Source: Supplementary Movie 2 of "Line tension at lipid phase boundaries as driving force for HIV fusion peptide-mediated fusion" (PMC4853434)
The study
The authors use cell-free artificial membranes to test how lipid composition affects membrane fusion mediated by the HIV gp41 fusion peptide (HIV-FP). They vary the saturated lipid, the sterol and added line-active compounds.

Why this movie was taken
It belongs to the experiments varying the acyl chain length of the saturated lipid. According to the methods, planar supported lipid bilayers (SLBs) were incubated with 5 µM HIV-FP for 10 min and washed, then large unilamellar vesicles (LUVs, extruded through 100 nm pores) were added. LUVs and SLB are both saturated lipid/DOPC/DOPS/cholesterol (2:1:1:1). Four panels, left to right: DLPC, DMPC, DPPC, DSPC as saturated lipid, in order of increasing chain length. TIRF microscopy, shown in grey; the signal is DiD (0.5 mol%), a lipid dye put in the LUV membrane. Each panel is 55 x 55 µm. Total time 519 s over 183 frames (about 2.8 s apart if evenly spaced); no clock or scale bar is visible.

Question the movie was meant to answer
What do single LUVs do at the supported bilayer over time, and does this differ between the four lipid compositions?

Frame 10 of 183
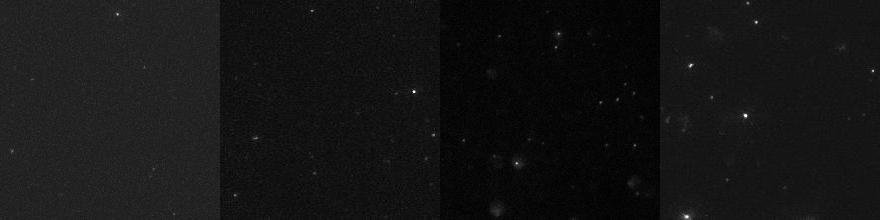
This is a cell-free version of HIV entry. Labelled LUVs stand in for one membrane, and an SLB carrying the gp41 fusion peptide stands in for the other. The peptide normally inserts into the target cell membrane; here it works without the rest of gp41, so lipid composition can be tested directly. An LUV that docks should hold its DiD in a compact spot. If its membrane merges with the SLB, DiD should spread sideways and fade, although this lipid mixing alone cannot separate hemifusion from full fusion. Longer saturated chains are expected to favour ordered domains, thicker than the surrounding disordered membrane. The movie therefore probes whether this mismatch, which raises the energy of domain edges, affects docking and fusion.

This is the first image of the recording, and LUVs have already bound in all four compositions. DLPC holds only a few faint spots and DMPC somewhat more, both mostly compact, as docked, unmerged vesicles should be. DPPC and DSPC also show diffuse patches a few micrometres wide, some in DPPC around a bright centre. These are probably DiD released into the SLB before recording began, perhaps confined by domains, but one frame cannot exclude another origin. The bright DSPC spot in the close-up remains compact, consistent with an intact docked LUV or a small cluster.

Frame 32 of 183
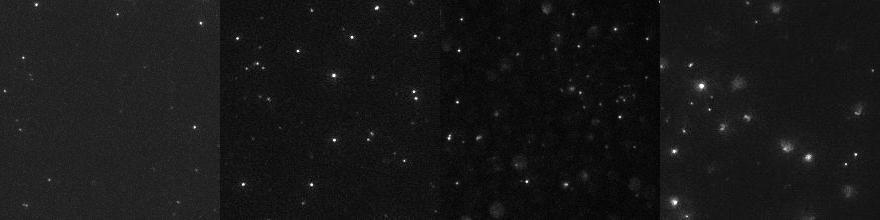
LUVs are now docking and, in the two longer-chain compositions, merging with the SLB. In DSPC the spot I read as an intact LUV has become an irregular, lobed patch within about 12 s, and later arrivals follow the same course, starting compact and then broadening and dimming; one widens from about 1.3 to 3 µm in 27 s. DPPC shows new round patches. Its bright centre loses about half its peak while the halo widens from about 2 to 3 µm, and a small off-centre core remains, so probably only part of that deposit has merged. Patches forming during the movie make lipid mixing the likely source.

DiD moves at about 2–3 µm²/s in another supported bilayer [PMC4704007] and would then disperse in seconds, so patches holding at a few micrometres suggest slowed or confined diffusion, probably by ordered domains. One very bright DSPC vesicle appears at two points about 1 µm apart in successive images and is gone in the next; an equally bright one soon docks about 2.5 µm away. Vesicles probably sample the surface before they hold.

DLPC gains few LUVs. DMPC gains many; about half of its new bright arrivals have gone by the next image, while most that stay are compact, so docking alone does not ensure merging.

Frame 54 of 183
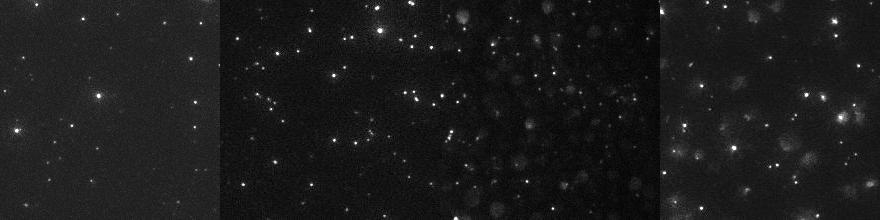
Docking and lipid mixing are now separating clearly by composition. In DSPC, released DiD spreads and then stalls. One central patch widens from about 1.6 to 3 µm during this minute, another patch reaches 3.8 µm halfway through and stops there, and the oldest central patch holds at about 3.2 µm while losing half its brightness. The early spreading is only about 0.01–0.02 µm²/s, roughly 100 times slower than DiD in a fluid supported bilayer [PMC4704007]. Slow diffusion within a bounded or poorly connected area would fit, with the fading from slow escape of dye, bleaching or both. A newly docked bright LUV, or cluster, starts to spread within about 11 s, yet neighbouring small spots stay compact for 40 s or more, so the delay between docking and merging varies.

In DPPC, a bright arrival becomes a round patch about 2.2 µm wide within 20 s and then grows ever more slowly, to about 2.6 µm after a minute. Older patches keep their outlines to within about 0.2 µm, which also fits bounded DiD.

DMPC keeps accumulating compact spots, and DLPC is now gaining some. Even their bright arrivals have not spread over the 11–20 s visible so far, so high dye load alone probably does not produce patches.

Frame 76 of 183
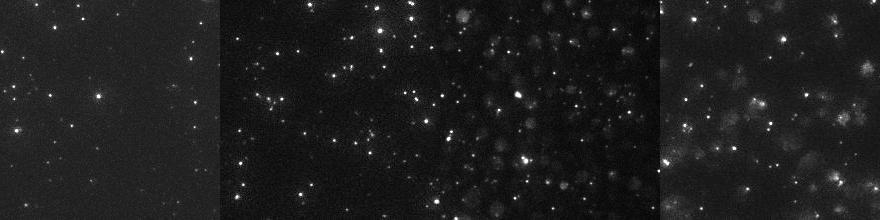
Docked LUVs in DSPC wait for varying times and then release their DiD over tens of seconds. One bright deposit stays compact for about 15 s, is lobed by about 20 s and is a dimmer, broader patch by about 35 s. Another begins to spread within about 11 s, while several neighbours remain intact throughout this minute. Small arrivals merge too, one of them within 6 s of docking, so cluster size or dye load alone does not set the delay. The wait probably reflects a barrier that each contact must cross, perhaps depending on local peptide density or a nearby domain edge; DiD shows neither. Brighter deposits spread while keeping bright cores, suggesting clusters that merge only partly or one vesicle at a time.

The older DSPC patches no longer widen clearly; they hold at about 3–4 µm while fading. DPPC patches also keep their size and place but hold their brightness better. Both suggest confinement, with dye perhaps escaping faster in DSPC.

DLPC and DMPC gain more LUVs, and their brightest ones have stayed compact for over a minute. Most new bright vesicles there are seen in a single image and leave no haze behind, so detachment is more likely than dispersal of their dye. Firm binding is thus a minority outcome in these two compositions.

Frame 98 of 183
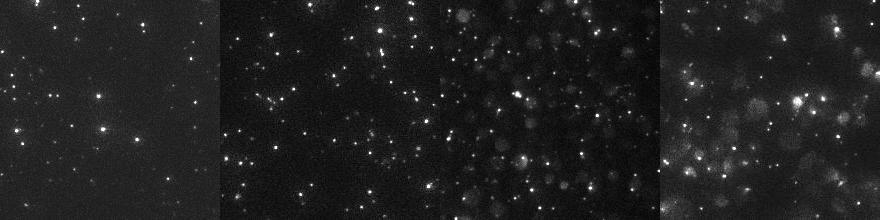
In DSPC, a fresh wave of LUVs docks and several merge soon after arrival. One spreads from its first images and fades into a broad patch within about 40 s. Three others arrive within the same 8 s or so, roughly 5 µm apart, yet diverge: one becomes a coreless patch, one spreads but keeps a bright core, and the third dims while staying compact. Several older LUVs remain compact throughout this minute. Such local variation fits a barrier crossed separately at each contact, though differing vesicle size or clustering could contribute. The dimming without a patch could mean partial dye release. A bright LUV that has just docked on an older, half-spread deposit merges within about 9 s of arriving, and the two now share one patch. The brightest arrival of all gains a halo over about 12 s but then keeps its core, as expected of a cluster that merges only in part.

In DPPC, a bright deposit rounds into a patch with a core, while older patches largely keep their outlines, again favouring confinement.

DLPC gains bright LUVs that stay compact for at least 30 s, and DMPC still shows no clear patches, strengthening the separation between docking and merging.

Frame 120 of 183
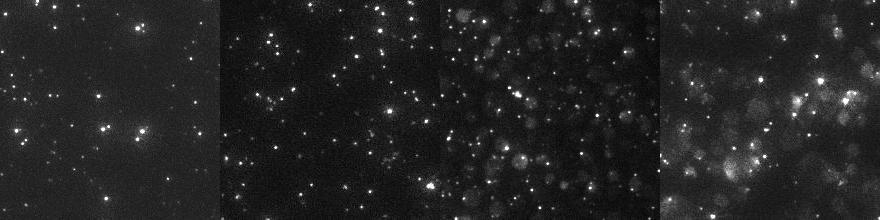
The largest patch of the field now forms in DSPC. Two or more bright LUVs or clusters dock within about 9 s on membrane already carrying DiD, the local signal roughly doubles, and by about 40 s their cores have melted into one patch 9–10 µm wide. Merged membrane can therefore accept further fusion. Elsewhere merging continues contact by contact. One LUV with a faint halo becomes a diffuse patch over about 20–30 s, while a neighbour only a few micrometres away stays compact for the full minute. Another shows in a single image and leaves no patch; since merged DiD lingers here, it more likely detached. New LUVs arrive near older deposits; some spread around a persistent core, while others stay compact for over 40 s. Their grouping may reflect sticky sites or vesicle-to-vesicle binding, perhaps peptide-mediated, or simply crowding.

An older DSPC patch keeps a width of about 3 µm throughout this minute, again favouring confinement or very slow diffusion. DPPC patches mostly hold their borders as before.

DLPC and DMPC gain bright LUVs or clusters without clear patches. One DLPC group stays compact for about 50 s, and the glow around the brightest does not grow, so it is probably optical blur. Docking still does not ensure lipid mixing.

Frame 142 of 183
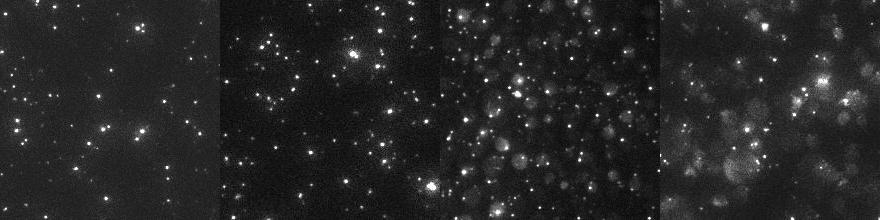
Merging in DSPC continues one contact at a time, and an LUV's docking history does not predict when it will merge. An LUV already docked at the start begins to spread within about 6 s and is a diffuse patch by about 20 s; it then dims but keeps a visible outline, about 2.5 µm wide, to the end of this minute. A fresh arrival has a clear halo within about 11 s and dwindles to a faint core in a dim patch over the next 30 s, while an older LUV about 2 µm away stays compact throughout. That favours a barrier set at each contact over one set by the broader membrane region. A second bright deposit docks against one that arrived only about 9 s earlier; the pair stays intense for about 20–30 s, then spreads while keeping its cores, probably as a cluster releasing DiD in stages.

In DPPC, a bright spot becomes a round patch by about 20 s and then largely holds its border for 40 s, again suggesting confinement.

A very bright DMPC arrival persists for about 50 s without its surrounding glow growing, and DLPC only adds compact spots. Both still dock LUVs without detectable dye spreading.

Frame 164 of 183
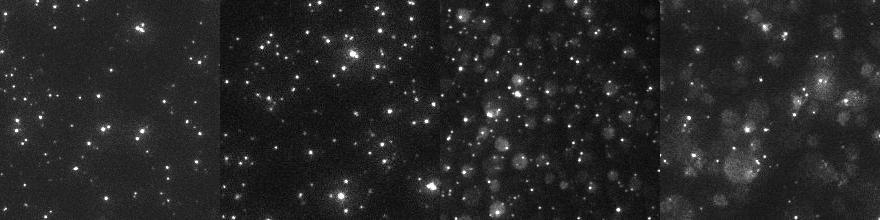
DMPC still binds LUVs without visible lipid mixing. A very bright LUV or cluster docks within about 11 s and stays compact for the next 50 s, its glow never broadening. Two faint nearby spots brighten at fixed positions and stay brighter, probably because further LUVs bind there or loosely held ones settle closer to the SLB. Well over half of the bright newcomers show in one image only and leave no haze, so most contacts fail within seconds, probably by detaching. Those that pass this stage do not drift and are probably held by several contacts, perhaps peptide-mediated. Inefficient capture may limit docking here, but it cannot explain why firmly held LUVs do not merge.

In DSPC, an LUV docks at the edge of the large existing patch, spreads within about 10–20 s and is almost lost in it by 40 s, so already-merged membrane can still accept more fusion. In each of the three images before it docked, a compact spot appeared at a different place on the same patch, a few micrometres apart; this may be the same vesicle roaming before it is captured, or separate brief visitors. The bright deposit beside other patches also loses much of its core, supporting staged release.

DPPC patches largely keep their borders, while DLPC adds only compact spots.

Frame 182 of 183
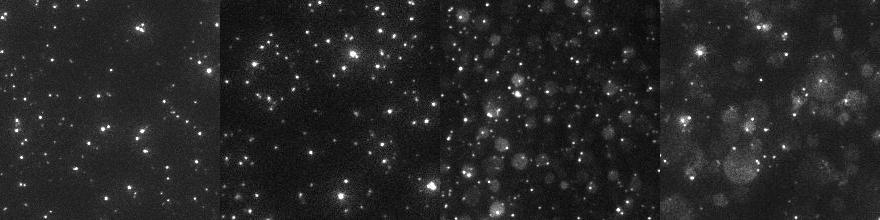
By the end, LUVs in DSPC are still docking, leaving and merging at separate contacts. One LUV docks at the rim of an existing patch, spreads within about 8 s and nearly fades by 20 s. Merging at patch rims may mean these are domain edges, where thickness mismatch lowers the barrier, but the field is now crowded with patches, and DiD alone cannot show where domains lie. A newcomer beside two compact LUVs blurs and dims within about 17 s, while both neighbours stay intact. A bright arrival lands on a deposit that was already spreading and keeps its core for over 30 s, probably as an incompletely merged cluster.

Several bright DSPC arrivals appear in a single image and are gone 3 s later without a patch. Since merged DiD here lingers for minutes, these vesicles most likely touched the SLB and detached.

DPPC patches keep their borders. New bright LUVs in DLPC and DMPC remain compact, though the DMPC one has only just appeared. Across the movie, all four compositions dock LUVs, but only the two longer-chain ones show clear dye spreading; whether fusion pores open remains untested.

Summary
LUVs carrying DiD bind an SLB bearing the gp41 fusion peptide. Docked vesicles hold DiD in compact spots, whereas merging releases it sideways. In the first image all four compositions already hold a few LUVs, with faint patches in DPPC and DSPC. By about 130 s, DLPC and DMPC have gained mainly compact LUVs, while DPPC and DSPC show many patches of released dye. DSPC LUVs merge one contact at a time: some spread within 11 s of docking, others wait minutes. Bright deposits, probably clusters, release DiD in stages. DSPC patches commonly widen to about 3–4 µm within a minute, then stall and fade; one patch fed by several LUVs stays 9–10 µm wide from about 320 s to the end. DPPC patches also stall at a few micrometres but keep their brightness better. DLPC and DMPC keep docking LUVs to the end. Longer saturated chains probably promote merging through domain edges, where thickness mismatch costs energy, but domains and peptide are unlabelled.

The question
Single LUVs touch and leave, dock and stay compact, or release DiD into the SLB, and these fates differ between compositions. Among bright newcomers, the share seen in only one image is 63% in DLPC, 71% in DMPC, 22% in DPPC and 45% in DSPC. Of those that stay, none of 68 in DLPC and none of 94 in DMPC spread within 30 s, against 26 of 195 in DPPC and 29 of 131 in DSPC. Frames 54, 98, 142 and 182 show this contrast. The brief visitors in DLPC and DMPC leave no measurable haze, although dye dispersing at 0.5–3 µm²/s should leave one, so they mostly detach. Fusion completed between two images could still be missed. The split between shorter and longer chains is clear, but each composition has one field and there is no peptide-free control. The higher DSPC fraction is therefore only suggestive, and hemifusion cannot be told from pore opening.

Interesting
1. Released dye stays in place. One DPPC patch widens only from about 3.2 to 3.8 µm between frames 54 and 182, over 6 min. DiD may be trapped inside a domain, or the merged membrane may be immobile or incompletely joined to the SLB. I am confident of the persistence, much less of its cause. Bleaching part of a patch, with a separate domain marker, would distinguish these.

2. Some DSPC LUVs merge at the rims of existing patches. Rims may be domain edges with a lower fusion barrier: in the companion movie, bound LUVs line the domain boundary on a giant vesicle. Crowding or chance could still explain a few cases here, so my confidence is low. Mapping events against pre-labelled domains and randomised positions, with and without line-active lipids, would test it.

3. Neighbouring DSPC LUVs wait very different times. The barrier may depend on local peptide number or edge contact, or on vesicle size. The variation is clear, the cause a guess. Waiting-time distributions across peptide doses, plus a content dye to detect pores, would help.

